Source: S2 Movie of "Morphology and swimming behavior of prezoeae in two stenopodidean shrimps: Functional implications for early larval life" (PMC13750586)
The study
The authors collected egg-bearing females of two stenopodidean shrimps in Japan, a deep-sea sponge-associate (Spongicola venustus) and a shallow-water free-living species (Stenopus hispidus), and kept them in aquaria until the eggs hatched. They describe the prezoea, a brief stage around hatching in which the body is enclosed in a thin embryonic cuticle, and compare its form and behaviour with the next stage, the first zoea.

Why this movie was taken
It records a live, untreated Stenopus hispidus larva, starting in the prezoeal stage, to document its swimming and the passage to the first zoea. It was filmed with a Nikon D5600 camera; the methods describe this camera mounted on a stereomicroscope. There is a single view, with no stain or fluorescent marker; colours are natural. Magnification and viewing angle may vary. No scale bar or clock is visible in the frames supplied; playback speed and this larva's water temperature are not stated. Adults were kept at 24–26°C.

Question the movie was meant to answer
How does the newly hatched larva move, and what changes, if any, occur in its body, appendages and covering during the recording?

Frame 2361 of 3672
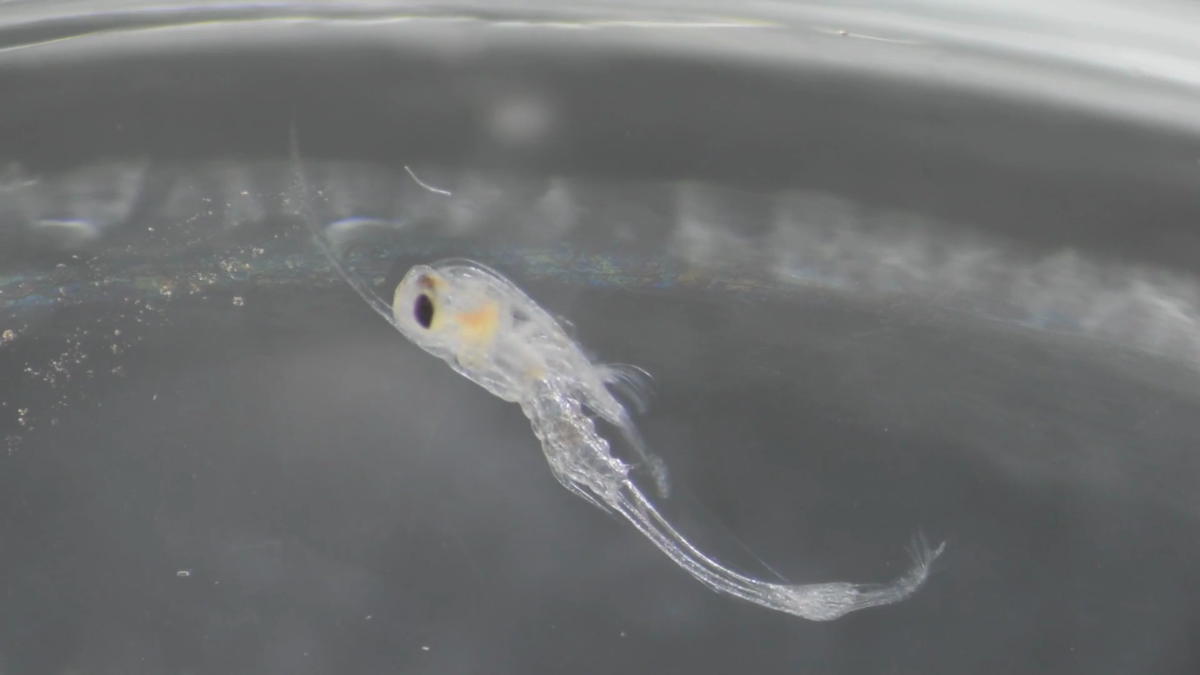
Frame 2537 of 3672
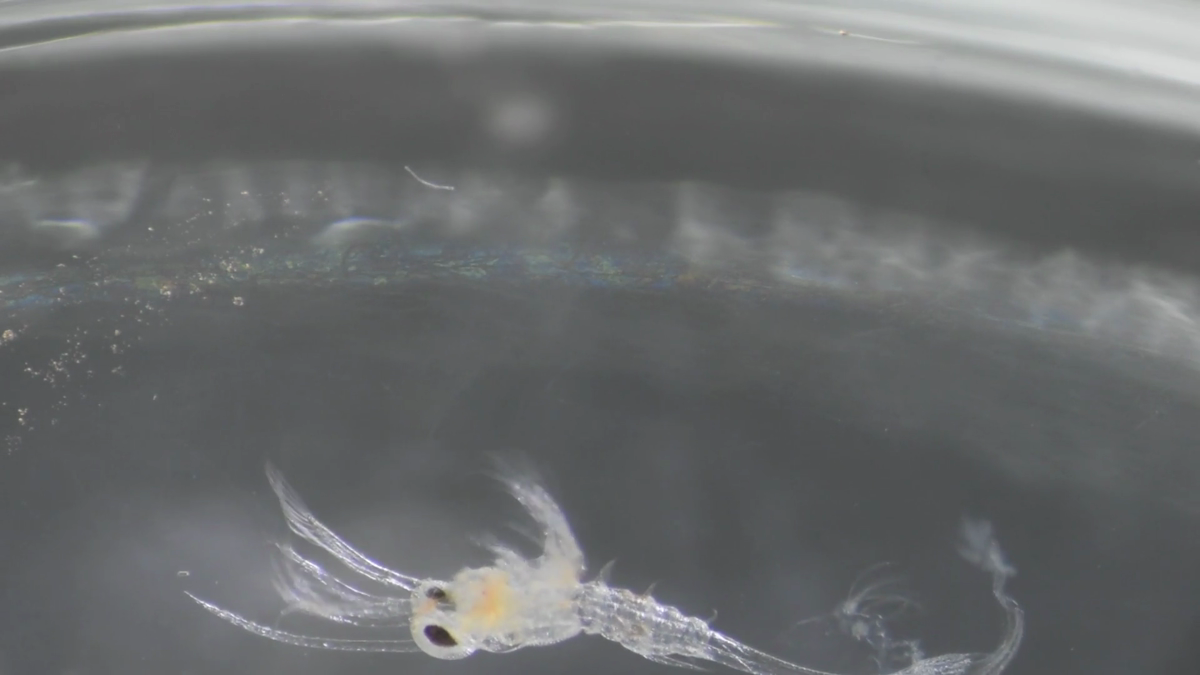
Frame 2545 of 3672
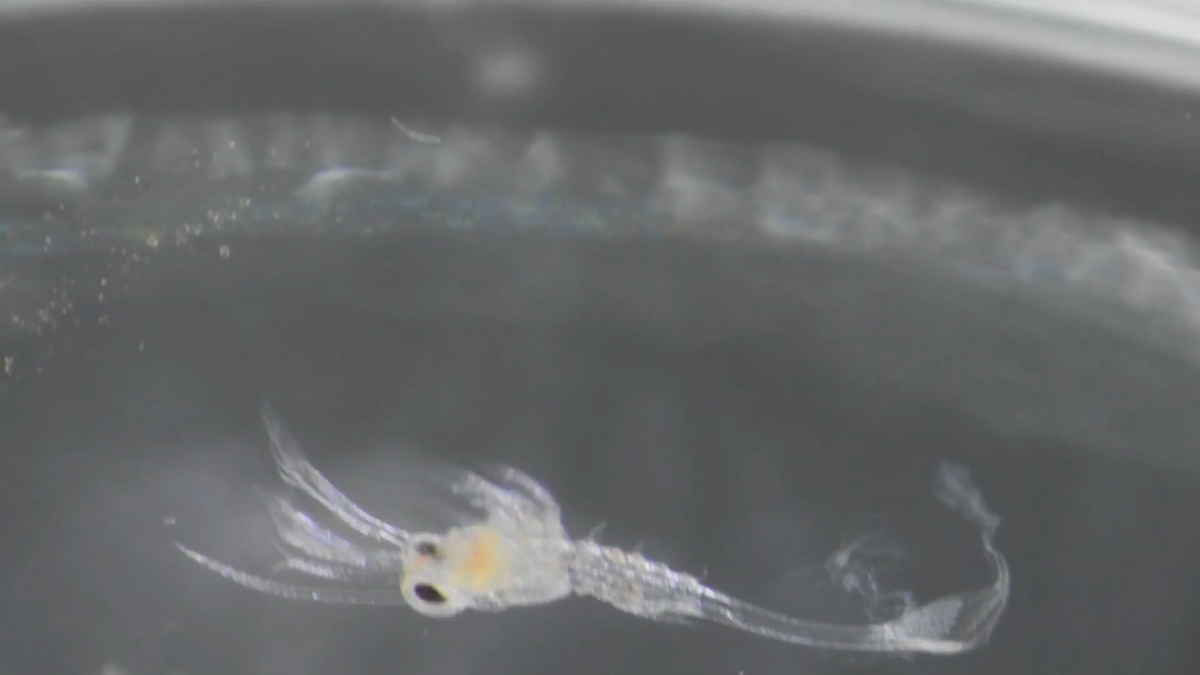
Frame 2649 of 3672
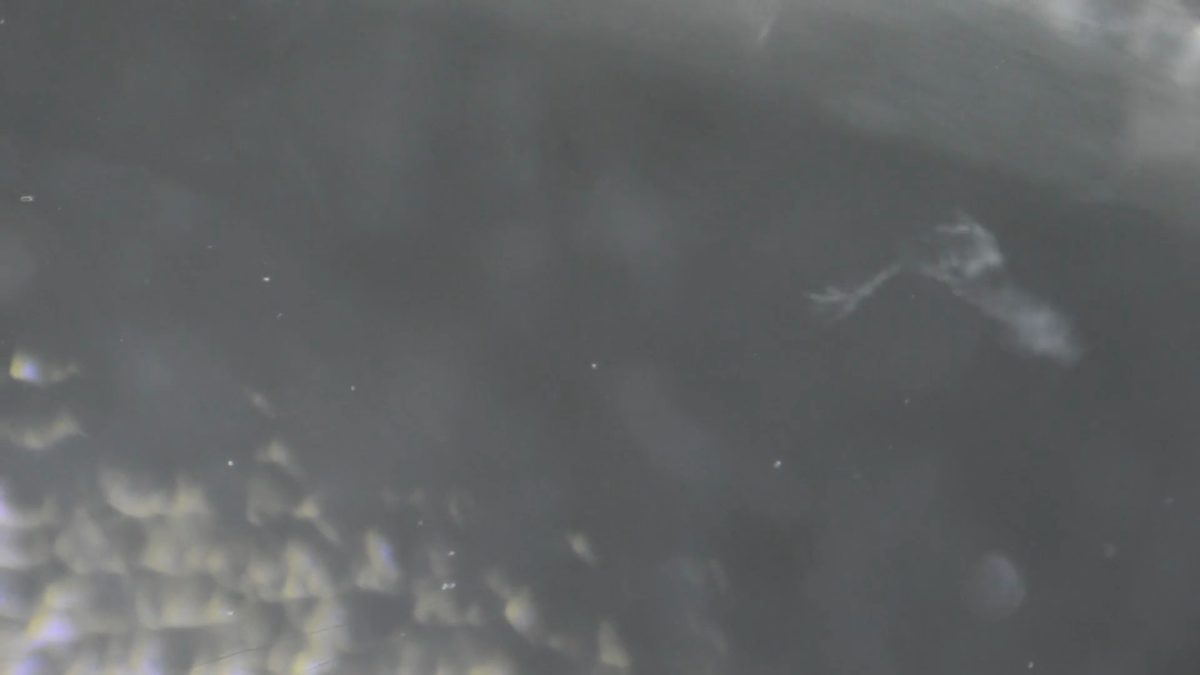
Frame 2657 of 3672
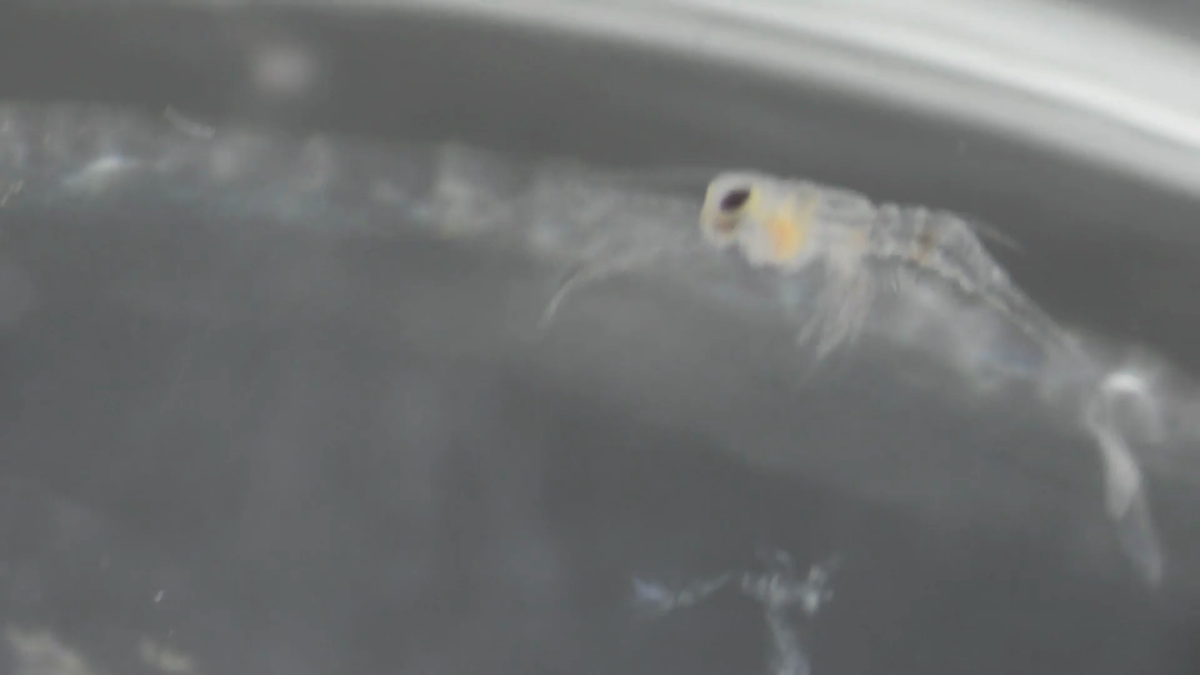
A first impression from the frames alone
The prezoeal cuticle may come off as one linked piece, with a thread coupling limb sheaths to the telson. Seen: while the limbs are still folded, a fine straight thread runs from near their bristly tips to the telson, and the telson sheath slides tailward. The limbs spring free almost together at about 2400. The emptied limb sheaths and telson sheath then hang from the telson until about 2640-2647, and a branching cast remains. Inference: the thread ties the limb coverings to the telson covering, so tailward slip of one could pull on the other, and the telson serves as the last anchor. This could explain the near-simultaneous limb release. The force itself is not shown; body-fluid pressure or the limbs' own pull could be enough.

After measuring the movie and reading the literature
Shrimp hatchling's first skin pulled off by tail
In two filmed hatchling shrimps, one of each species, a fine strand or membrane links the first skin on the limbs to the skin on the tail while it is shed tailward, as the authors already describe.

The pull itself was not tested: no force measurement, cut membrane or stained cast exists here, and some measurements go against a simple taut thread. What is seen is a link, and the authors already describe it.

A stenopodidean shrimp hatches wrapped in a thin embryonic cuticle. A strand between the limb coverings and the telson appears in 2 of 2 filmed moults: one Stenopus hispidus (S2) and one Spongicola venustus (S1). In S2 it is not visible at frame 2199, begins to show at 2227, and is clear until about 2416. It stands above parallel lines beside it and is nearly straight, but fades near the limbs.

Before the limbs open, limb-sheath tips creep tailward in 2 of 2 moults. In S2 the distance from sheath tip to strand foot falls from 181 to 134 pixels while the pleon chord does not shorten, and the telson sheath slips from 52 to 85 pixels. In S1 the distance falls from 135 to 104 pixels with a roughly steady chord. These are hand-read points.

Several results count against a cable that times the release. In S2 length plus slip is not constant, falling from 233 to 203 pixels. In S1 the strand looks bowed, though its upper part is too faint to trust, and the distance rises again to 121 pixels as the limbs open. Release is two-step: in S2 limbs spread between 2395 and 2402, but sheaths cling until about 2423; S1 also keeps its sheaths on after the limbs open. Active limb extension is a serious rival for the final step.

The emptied sheaths hang from the telson in 2 of 2 moults. The free cast, seen only in S2, is one branching piece.

The source paper states that the cuticle is 'gradually pulled away via the connecting membrane by extension movements of the pleon' and 'drawn posteriorly by the telson', with the telson cuticle last. Figures 1, 4 and 6, viewed in the reviewer copy, do not show the shedding. Two attachments could not be read. The other paper opened, on Neocaridina tail moulting, has no such linkage in the passages read.

Linkage is well supported, useful traction likely, control of release timing untested. What remains beyond the paper is a few measurements from one larva per species and the two-step timing. More moults, and cutting the membrane, would be needed to say more.

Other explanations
1) Passive tether, with limbs freed by their own movement or body swelling. For: spreading within 7 frames in S2; bowed strand and rising length near release in S1. Against: sheath tips creep tailward while limbs are folded, 2 of 2 moults. About 20% as the whole account; a strong rival for the final release. Not separable without intervention.
2) Debris, mucus or loose seta. For: S1 has a dashed speck-like streak nearby, distinct from the strand. Against: a link in the same place in 2 of 2 moults, moving with the animal. About 4%.
3) Display or compression artefact. Against: persists over many frames above parallel lines in S2. About 1%.

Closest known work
PMC13750586 (source, opened): same mechanism and same movies, stated in words. Left as new: only measurements and the two-step timing.
PMC11883442 (opened by passages): Neocaridina first moult, tail shape change; the passages read describe no linkage between limb and telson cuticle.
Five searches returned no other close account. Telson threads of hatching crayfish are a remembered lead, not tested.

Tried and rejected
Constant-length cable test in S2: failed (sum 233 to 203 px). Straightness in S1: bowed or too faint to score; frame 880 locked onto debris. Monotonic shortening in S1: fails after 832, when the distance rises to 121 px. Brightness on the two sides of the S2 strand as a test for a sheet: inconclusive, background gradient. Splice check: none in 2178-2507. s005 and s008 could not be read.

